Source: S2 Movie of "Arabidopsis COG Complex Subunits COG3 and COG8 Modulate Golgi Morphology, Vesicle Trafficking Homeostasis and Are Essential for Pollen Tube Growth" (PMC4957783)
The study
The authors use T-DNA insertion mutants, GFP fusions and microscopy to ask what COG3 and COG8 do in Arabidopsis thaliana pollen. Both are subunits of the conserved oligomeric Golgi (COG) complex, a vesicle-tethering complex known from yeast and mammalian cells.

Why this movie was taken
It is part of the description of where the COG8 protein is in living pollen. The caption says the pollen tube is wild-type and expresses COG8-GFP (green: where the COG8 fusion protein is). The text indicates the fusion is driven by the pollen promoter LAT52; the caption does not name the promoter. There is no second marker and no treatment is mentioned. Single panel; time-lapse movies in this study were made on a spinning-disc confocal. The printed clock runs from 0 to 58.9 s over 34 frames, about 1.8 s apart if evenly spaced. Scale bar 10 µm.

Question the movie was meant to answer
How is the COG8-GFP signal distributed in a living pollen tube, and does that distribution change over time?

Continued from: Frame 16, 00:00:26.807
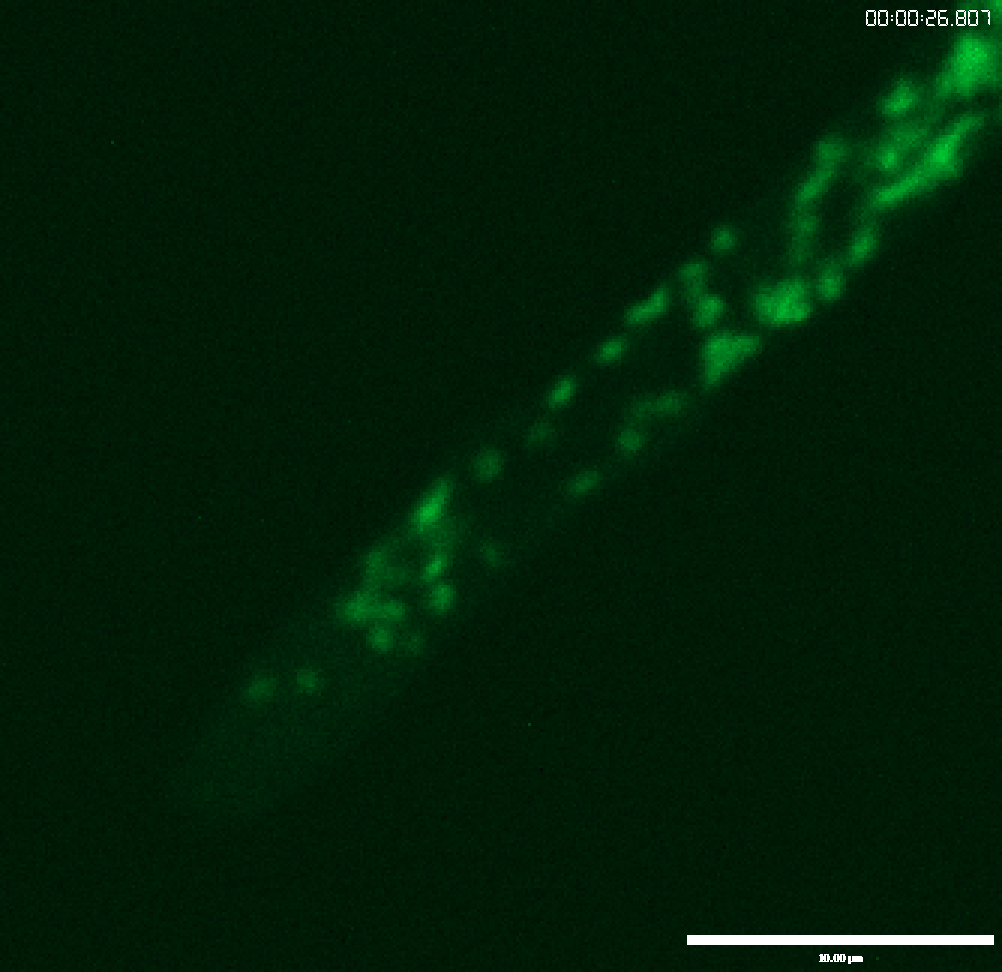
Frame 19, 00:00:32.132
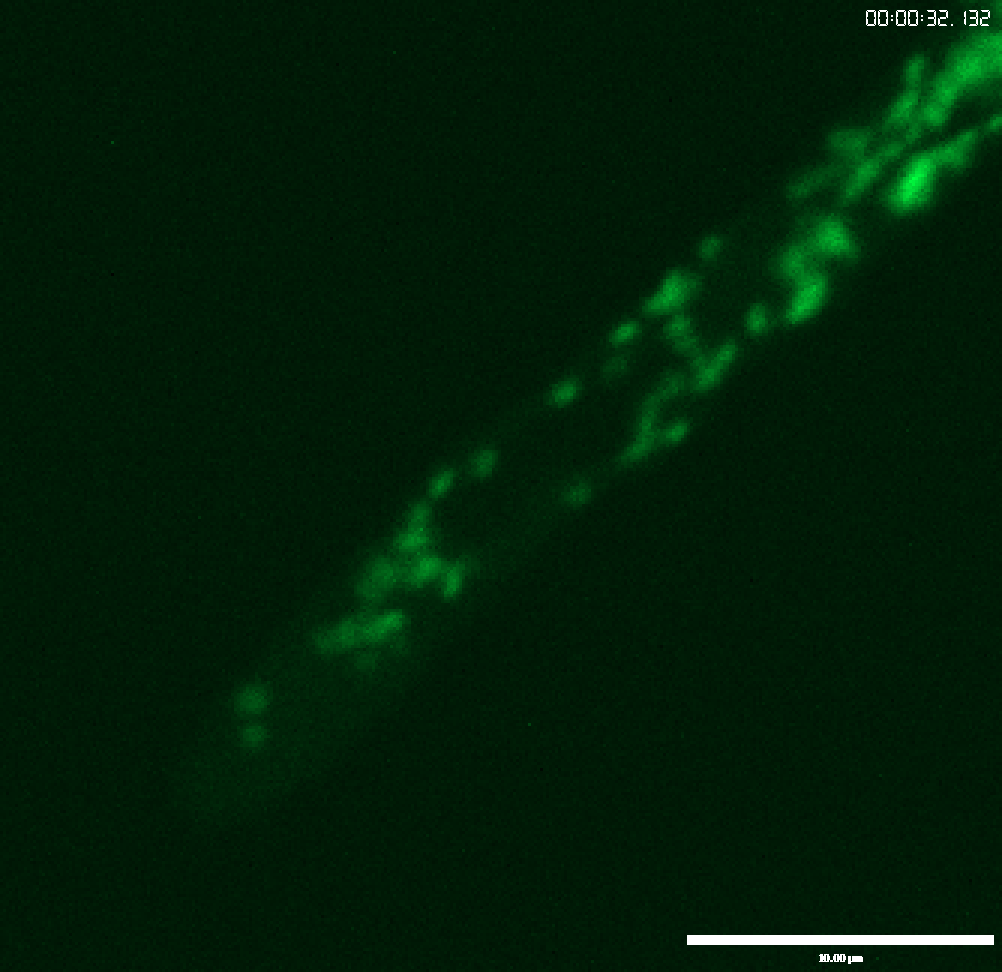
One COG8-positive body heads back toward the apex, so withdrawal from the subapex is reversible rather than the one-way turnaround I favoured. The hinder of the two most apical bodies barely moves at first, then runs about 1.6 µm tipward within 1.8 s (about 0.9 µm/s, if matched correctly) and slows. It passes its near-stationary neighbour and halts roughly 3 to 3.5 µm behind the tip. This start-run-stop fits transient myosin engagement, and shows that the edge of the clear zone shifts locally. Entry of a new body from another focal plane remains possible.

The tipward backlog clears only piecemeal. The previous fast runner has stalled; another body leaves the front clump and advances about 2 µm to close up behind the next stalled bodies, while the second clump releases one small body. On the opposite flank, the rearward lane is running down: carriers creep back by 0.7 to 0.9 µm and bunch behind a stalled one, so the lane as a whole averages about 0.1 µm/s, against about 0.4 µm/s earlier. The subapical cluster creeps nearly 1 µm farther tipward. An elongated patch at its rear splits, one part edging rearward and one tipward, so the cluster may feed both directions.

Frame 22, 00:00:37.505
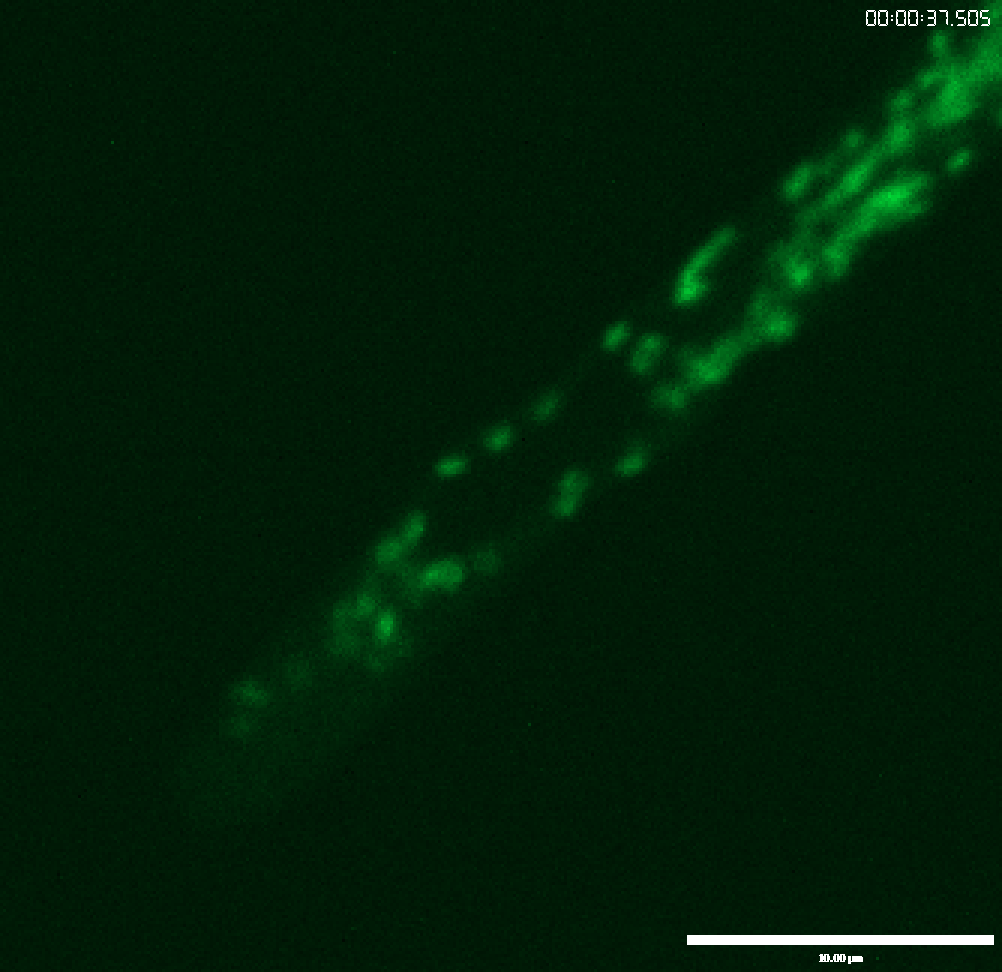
The tipward backlog, which was clearing only piecemeal, is now advancing along much of its length. Two COG8-positive bodies at its front move about 1.8 to 2.2 µm, one slowing as it meets a nearly stalled body. Behind them, the clumps shift about 1.5 µm and loosen into a chain, and the brightest mass draws out tipward. Such shared motion at roughly 0.3 to 0.4 µm/s suggests that many stacks have re-engaged myosin on parallel actin, perhaps helped by local cytoplasmic flow.

The opposite flank is mixed. Two carriers creep rearward by 0.6 to 0.9 µm while the next one reverses about 0.8 µm toward them, mostly in the last step, which uniform flow cannot explain. Farther back, two near-stationary bodies form a curved rod about 2.5 µm long, probably overlapping stacks, although stretching is possible.

A faint body appears to leave the front of the subapical cluster and move about 1.3 µm tipward, dimming. The two most apical bodies barely move, and the apical zone stays clear without measurable extension.

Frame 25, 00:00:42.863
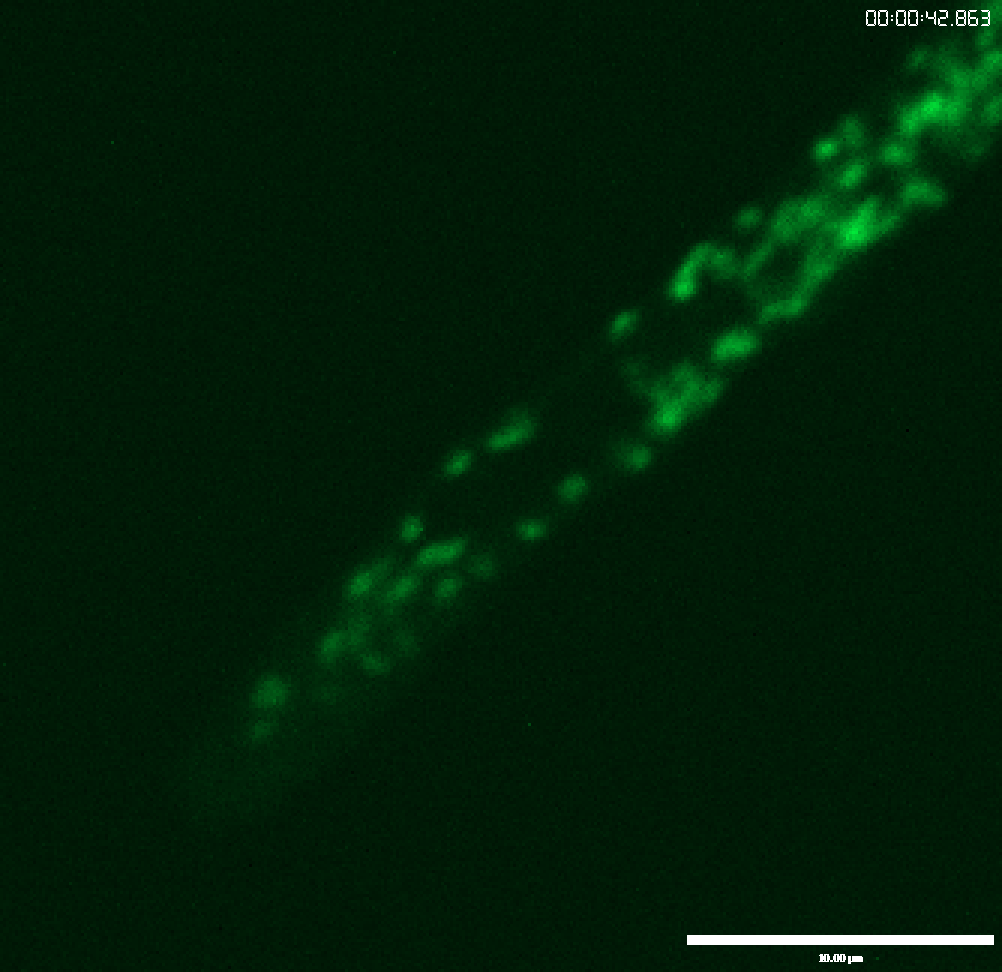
Neighbouring COG8-positive bodies in the subapical cluster are leaving in opposite directions, which supports two-way exchange there. One slides steadily tipward by about 1.4 µm while the body beside it stays put. A bright neighbour nearer the tube's centre appears to move about 1.3 µm rearward, though crowding makes that match tentative. One uniform flow would not separate such close neighbours. Stacks may engage different actin tracks individually, although a small circulation, tipward along this flank and rearward across the middle, could contribute.

The tipward stream keeps advancing: its front clump gains roughly 2 µm (0.4 µm/s), the next bright mass about 1.5 µm. Farther ahead, a stalled pair splits when its leader departs.

The opposite lane largely stalls. The body that reversed earlier continues tipward and meets a slower rearward neighbour. The rod's front stays anchored as a rear piece appears to separate and its back bends into a hook, favouring overlapping stacks over stretching.

The two most apical bodies withdraw together by about 0.7 µm, widening the clear zone slightly without measurable tip extension.

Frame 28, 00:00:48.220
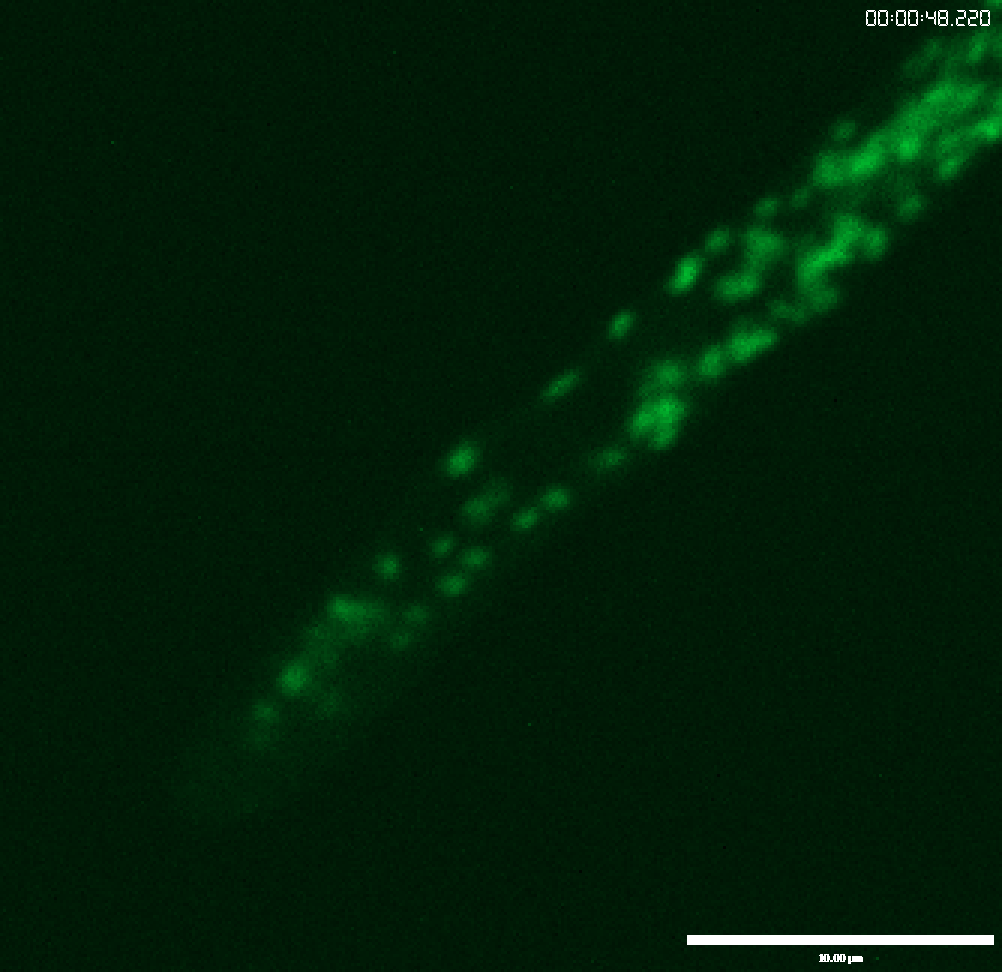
The tipward stream is jamming again: its front clump of COG8-positive bodies gains only about 0.3 µm, while followers run up behind it. A patch farther back advances about 2 µm, mostly in the first 3.6 s, then slows. The row looks briefly continuous before gaps reopen, so even a long band here is probably crowded stacks. The hooked rod likewise resolves into separate bodies, its front still anchored, which supports overlap over stretching.

Two-way traffic persists nearer the tip. An elongated body leaves the subapical cluster and travels about 2 µm rearward while slowing, as a neighbour slides about 1.5 µm tipward at a steady 0.3 µm/s. On the opposite flank, the converging pair overlaps, then one body leaves rearward, accelerating to about 0.7 µm/s; they may have passed or rebounded. Such contrasts fit stack-by-stack myosin engagement.

Of the two most apical bodies, the hinder withdraws about 0.8 µm as others approach from behind, with no measurable tip extension.

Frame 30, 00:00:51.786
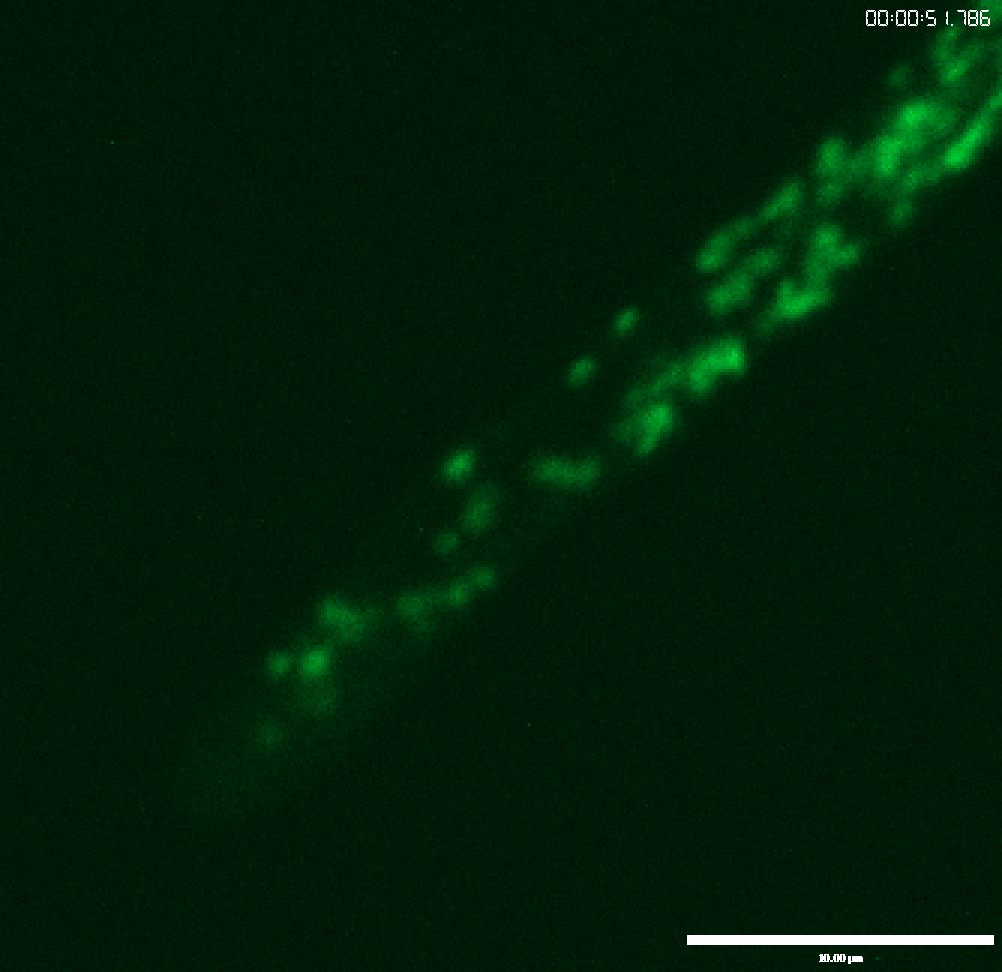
The subapex is again sending COG8-positive bodies rearward, while a neighbour crosses the tube rather than following either lane. The most apical bright body withdraws about 1.7 µm, speeding up from roughly 0.4 to 0.6 µm/s, and its partner follows by about 0.9 µm, mostly late. A dim spot stays nearer the tip, probably a body out of focus, so the clear zone has not simply widened.

Behind the cluster, one body moves about 1.4 µm, almost entirely sideways, and lines up with two others in a slanting row. This suggests that some actin tracks link the flanks here, though local eddies could do the same.

The tipward jam persists: its front clump gains only about 0.3 µm while followers close up by 0.8 µm. Ahead of it, a pair appears to reverse by about 1 µm to meet an oncoming body. On the opposite flank, one carrier runs 0.8 µm rearward, then stops behind a stalled neighbour. The tip shows no measurable extension.

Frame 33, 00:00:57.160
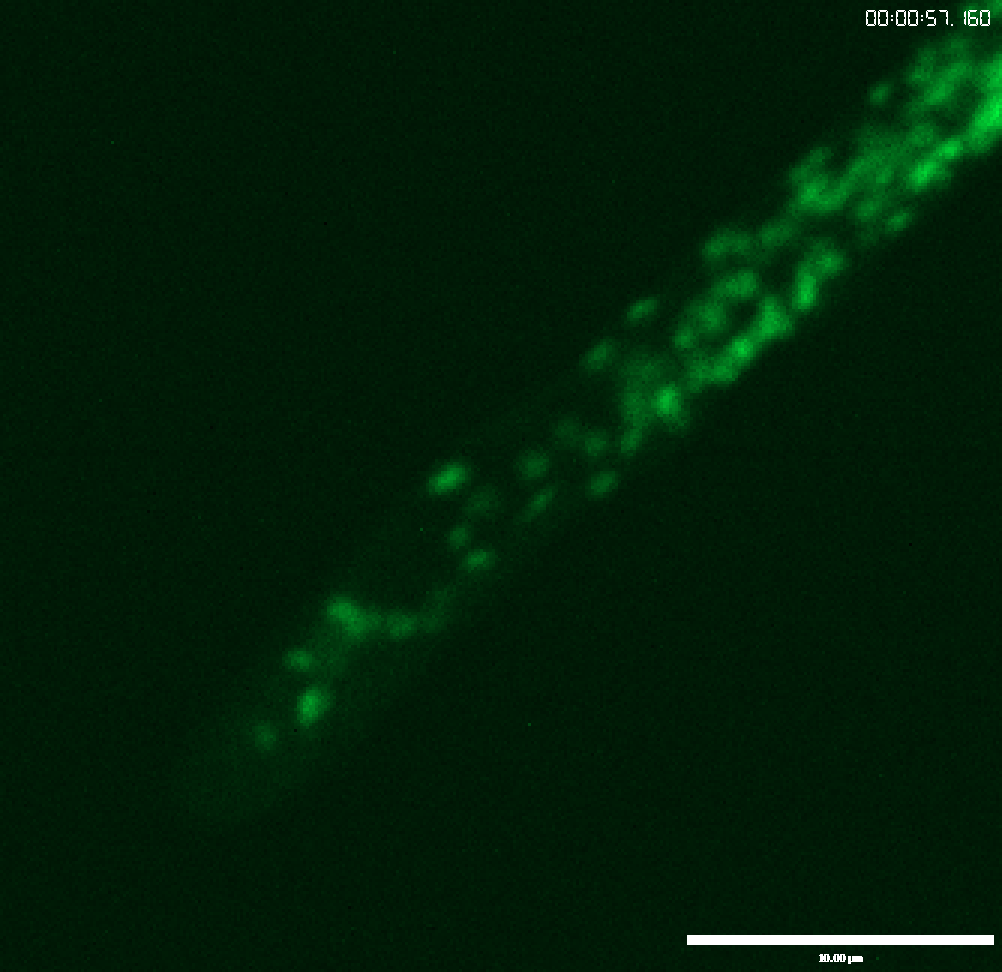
COG8-positive bodies are moving toward the apex again in the subapex, so the withdrawal there has partly reversed. The brightest body shifts about 1.4 µm obliquely forward across the tube at a steady 0.3 µm/s, although a dim body coming into focus could contribute. Its neighbour backs off about 0.6 µm. The dim spot nearer the tip stays in place and sharpens slightly, supporting a body near the focal limit.

Farther back, an elongated patch resolves into two: one part runs about 2 µm rearward (0.4 µm/s) while a faint part stays. The stalled pair on the rearward flank restarts, gaining 0.6 to 0.8 µm, mostly late.

The tipward jam persists. Followers advance about 1 µm into a curved band, while its front clump briefly opens into a ring and rearranges without net advance, as expected of crowded stacks rather than one rigid compartment.

Over 57 s, COG8-GFP has stayed on moving bodies, consistent with Golgi residence, without measurable tip extension; growth may be slow or paused.

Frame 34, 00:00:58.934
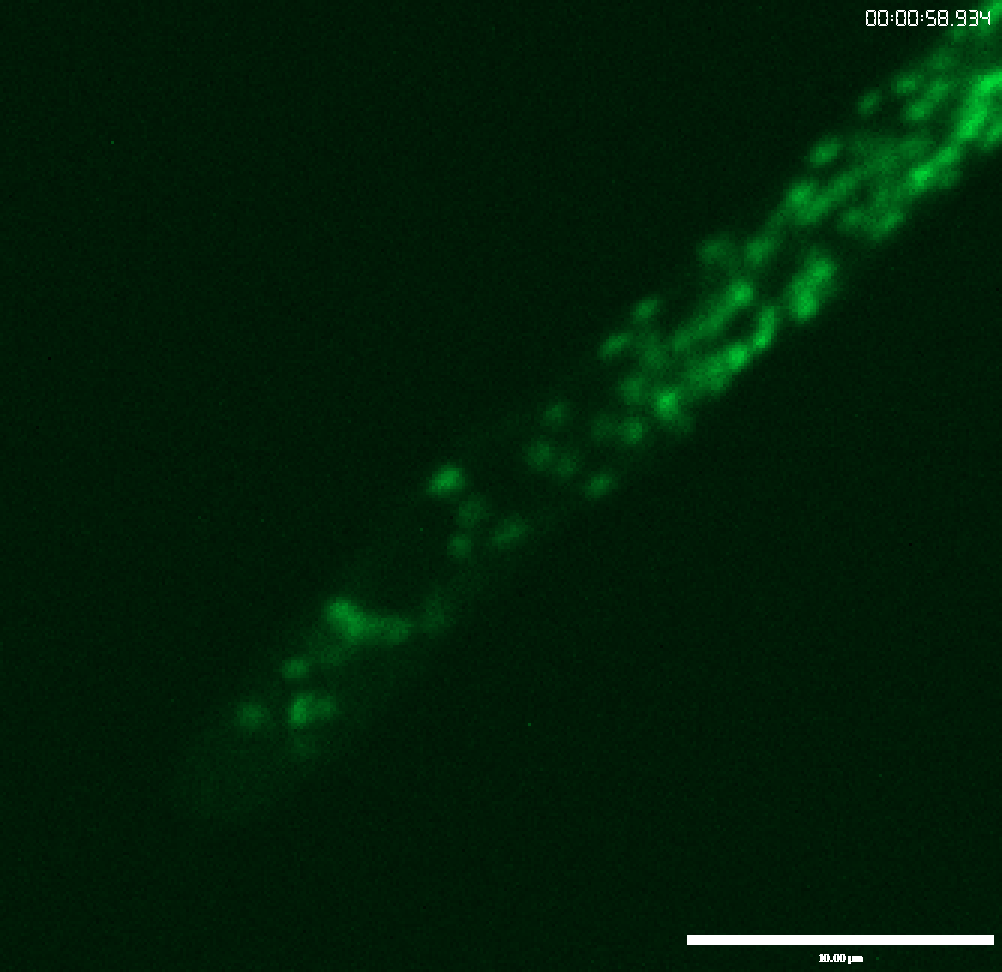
COG8-positive bodies are still shuttled individually to the last frame, while the tipward jam holds. Its brightest front body is stationary and followers gain only about 0.2 to 0.4 µm. Beside it, a diffuse patch resolves into separate bodies, while three discrete bodies line up into a rod about 2.5 µm long. Such rapid regrouping again favours overlapping stacks over tubules. On the opposite flank, one body moves about 0.6 µm rearward toward a near-stationary neighbour.

The dim body nearest the tip, which I described as staying in place, apparently shifts about 0.8 µm sideways (0.5 µm/s) and brightens. A second faint spot appears across the tube, so exchange through the focal plane could also explain this. The bright body behind it edges tipward.

Over 59 s, individual positions change continually, yet COG8-GFP remains punctate, dense in the shank and sparse toward the apex. This fits stable association with motile Golgi, although proof needs a second marker. Tip extension remains undetected.

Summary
A pollen tube elongates at its apex, supplied by cargo from separate Golgi stacks that myosins generally carry along actin. COG8-GFP marks discrete bodies, probably these stacks, which keep moving for 59 s. From 0 to about 27 s, shank traffic runs rearward along one flank and tipward along the other, typically at 0.2–0.6 µm/s. The rearward lane then runs down (32 s) and largely stalls, while the tipward stream bunches (23 s), clears piecemeal (27 s), advances more collectively (37–43 s) and jams from 48 s. The subapex behaves differently: after about 10 s its main cluster drifts tipward on the flank that is rearward farther back, while bodies on the other flank withdraw. Cluster and shank lane thus part, leaving a sparse stretch about 13–18 µm behind the tip. Neighbours also start, stop and reverse separately, suggesting stack-by-stack motor engagement, although crowding makes some matches tentative. Near the apex, bodies withdraw (18 s), return (32 s), withdraw again (52 s) and partly return (57 s). Long patches repeatedly resolve into separate bodies, favouring crowded stacks over tubules. Bodies stay out of roughly the last 3 µm. No tip extension is measurable (less than about 0.2 µm in the minute).

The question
COG8-GFP is concentrated on discrete bodies above a weak diffuse haze. They are dense in the shank, sparser in the subapex and absent from the extreme apex (0 s). Individual positions change within seconds, while the punctate pattern persists (0, 14.3, 26.8, 48.2 and 58.9 s). The regional pattern also changes slowly: the subapical cluster moves forward, a sparser stretch opens behind it, and the rear shank grows denser by the end. The movie therefore answers clearly that the signal is punctate and mobile in this tube. It answers only partly where COG8 resides: the pattern fits Golgi, but there is no second marker, and in mammalian cells lobe B has been found preferentially on vesicles [PMC6771879]. One tube, one focal plane and one minute leave generality and longer-term change open.

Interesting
1. The front of the subapical cluster moves from about 12 µm behind the tip (10.7 s) to about 7.5 µm (30 s), roughly 0.2 µm/s, and its rear follows to about 8 µm by 48 s. On that flank the shank lane runs the other way until about 27 s, so the subapex and shank may hold opposite circulations on separate actin arrays. I am confident of the movement in this plane, unsure of the cause. Test with z-stacks and an actin marker.

2. The rearward lane stalls after about 30 s while tipward traffic continues, then jams from 48 s. Meanwhile the tip does not extend, whereas Arabidopsis tubes can reach 5.3 µm/min [PMC4809301]. Transport and growth might be failing together, or stacks might be tethered to ER or held by disordered actin. I am confident of the stalls, not the mechanism. Image COG8 with ER and actin markers in tubes of known growth rate, and compare myosin mutants or low-dose latrunculin.

3. Weak haze extends into the body-free apex. It could be a cytosolic COG8 pool exchanging with stacks, excess fusion protein, or out-of-focus light and autofluorescence. Confidence is low. Test with untransformed controls, native-promoter expression in *cog8* mutants, and FRAP of single bodies.

